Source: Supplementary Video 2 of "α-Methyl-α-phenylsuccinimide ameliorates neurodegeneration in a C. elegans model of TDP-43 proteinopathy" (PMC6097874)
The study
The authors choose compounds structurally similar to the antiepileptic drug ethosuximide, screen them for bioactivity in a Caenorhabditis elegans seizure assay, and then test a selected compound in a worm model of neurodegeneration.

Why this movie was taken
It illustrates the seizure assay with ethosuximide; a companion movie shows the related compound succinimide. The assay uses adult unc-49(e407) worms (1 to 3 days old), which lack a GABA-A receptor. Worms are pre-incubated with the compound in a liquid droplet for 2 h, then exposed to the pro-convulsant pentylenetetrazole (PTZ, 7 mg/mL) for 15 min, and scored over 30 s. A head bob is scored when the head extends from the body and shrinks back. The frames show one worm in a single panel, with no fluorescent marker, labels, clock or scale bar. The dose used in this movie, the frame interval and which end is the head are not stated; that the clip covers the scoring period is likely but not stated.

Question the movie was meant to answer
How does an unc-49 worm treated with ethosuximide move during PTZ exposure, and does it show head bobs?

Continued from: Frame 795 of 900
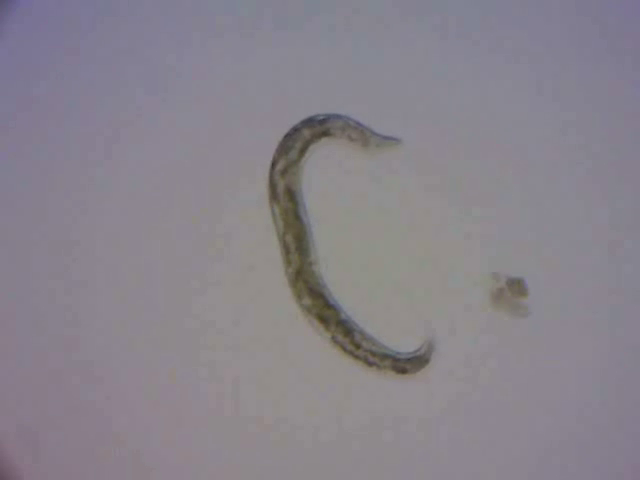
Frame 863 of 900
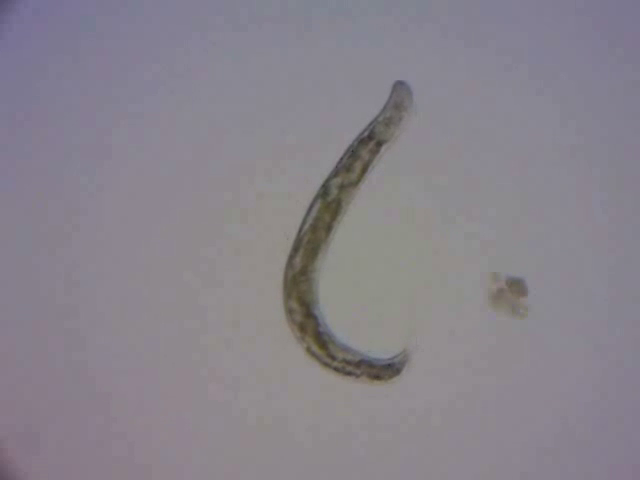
The worm ends its run of same-side turns and starts a stroke toward the other side, so the slight outward nose turn at the last note did begin a switch. First the older neck bend spreads through midbody, rounding the body into a C and drawing head and tail closer. Then the nose hooks outward, and the head and neck swing through some 70 degrees, fastest near and just after mid-interval, as the front trunk straightens. The whole sequence lasts 2.3 s if the clip spans 30 s.

The C concentrates into the posterior third, so B-type neurons probably relay the old contraction while head neurons drive the new side. The new head bend is still shallow, so drag or elastic recoil may help straighten the trunk. The tail stays curled and swings back outward as the front opens, showing reshaping more than thrust.

The head's large excursion could pass for extension, but the front of the intestine moves with it. The pharyngeal region instead comes to look steadily shorter, by roughly a sixth, while the fine nose turns blunt; the head is probably tilting toward or away from the viewer. A slow, single change without rebound is not a bob.

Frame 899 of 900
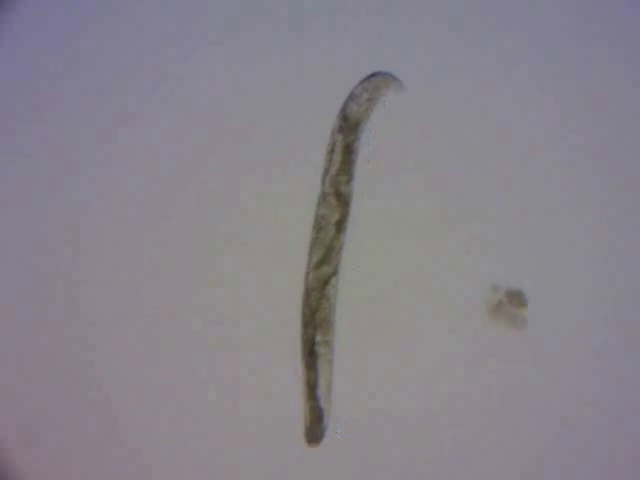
The worm rolls partly about its long axis as it straightens in view. The dark gut line shifts to one edge of the posterior body, a pale strip opens beside it, and the tail curl turns until its dark, blunt end is seen almost end-on, fastest after mid-interval, over 1.2 s if the clip spans 30 s. Much of the apparent uncurling is therefore the curl rotating out of the plane, and I cannot say how far posterior muscle relaxed. The head also returns to its old side: the shallow outward bend flattens, the head lines up with the trunk near mid-interval, and then it hooks inward. The switch I reported last time was thus brief and built no opposite trunk bend, with head motor neurons probably switching back.

The body looks about a tenth shorter than in its earlier straight pose. Both ends tilting out of the plane explain this at least partly, and the trunk is not clearly wider, but mild shortening cannot be excluded.

Relative to the debris, the front of the intestine moves forward slightly while the tail swings outward and backward, so reshaping dominates.

The pharyngeal region looks slightly longer at the end as the tapered nose comes back into view, and no recoil follows before the clip stops. I see no clear bob throughout, whereas the companion worm given inactive succinimide pulses its head lengthwise again and again. That fits ethosuximide protection, but it compares one animal with one.

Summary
*C. elegans* undulates when cholinergic motor neurons contract muscle on one side while the opposite side relaxes, normally helped by GABA acting through UNC-49. This mutant lacks that receptor, yet dorsal and ventral muscle still alternated. All times assume that 900 frames span 30 s. From 0 to 12 s the head led slow bends that travelled to the tail, with a clear S at frame 223 and a J as the wave ran out at frame 365. From about 12 to 17 s the worm nearly straightened, turned deeply and made one of its best advances. The head switched sides around 17–18 s. Midbody bends then formed and moved tailward (frame 607), followed by turns to one side until about 26 s, with little net headway. A brief head switch then reversed, and the worm partly rolled about its long axis, so it ended looking nearly straight with a hooked head and an end-on tail (frame 899). Head circuits and B-type neurons probably drove the bending, with drag and elastic recoil contributing. I saw no paralysis and no lasting co-contraction, although tilt out of the plane hides small length changes after about frame 500.

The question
The movie answers the descriptive question fairly clearly, and with its companion it supports the drug effect. The treated worm moves slowly and smoothly, with modest headway and pauses between strokes, and its bends repeatedly travel to the tail. I saw no clear head bob. In the large head excursions (frames 1–87, 511–607 and 795–863), the head swings sideways with the neck or trunk. The pharyngeal region does look 10–20% shorter or longer at times (frames 501–581, 711–781 and 795–899), but these are slow, single changes that go with a blunt or defocused nose, so tilt is more likely than retraction. In the companion movie, a worm given inactive succinimide pulses its head lengthwise in a steady rhythm, about every 16–20 frames and roughly 40–50 times in the clip, while its bends stay almost frozen until late. The treated worm shows no such rhythm. In other work, PTZ gives unc-49 worms head bobs with a paralysed posterior, and ethosuximide but not succinimide protects them (PMC6200019). Still, this is one worm against one, very brief or out-of-plane bobs could be missed, and neither the dose nor the scoring window is stated.

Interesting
1. The head held one side for long periods (roughly frames 235–475 and 530–780), while bends still travelled along the trunk. Head switching may be slowed by the mutation, PTZ or ethosuximide. I am confident of the holds, not the cause. Track head angle across genotype and drug combinations, then image calcium in SMD and RMD neurons.

2. Midbody bends arose without an obvious head switch (near frames 437, 580 and 670) and then moved tailward. Cord motor neurons may start bends locally, as cholinergic motor neurons can in other work (PMC5780042); drag or an unseen shallow wave could also contribute. The bend near frame 437 appeared together with the deepening head turn, so timing alone cannot separate these. My confidence is moderate. Image B-type neurons and muscle, or optogenetically silence head neurons, in treated worms.

3. The worm used slow, several-bend postures instead of the rapid C-shaped swimming typical of wild type. Worms without GABA transmission swim slowly in other work (PMC7986531), and two days of ethosuximide roughly halved unc-49 thrashing in liquid (PMC6200019), so genotype and drug may both contribute; surface contact could too. I am confident of the slowness only if the clip runs in real time. Compare wild type, unc-49 and rescued worms with and without each drug, at known frame rate and droplet depth.

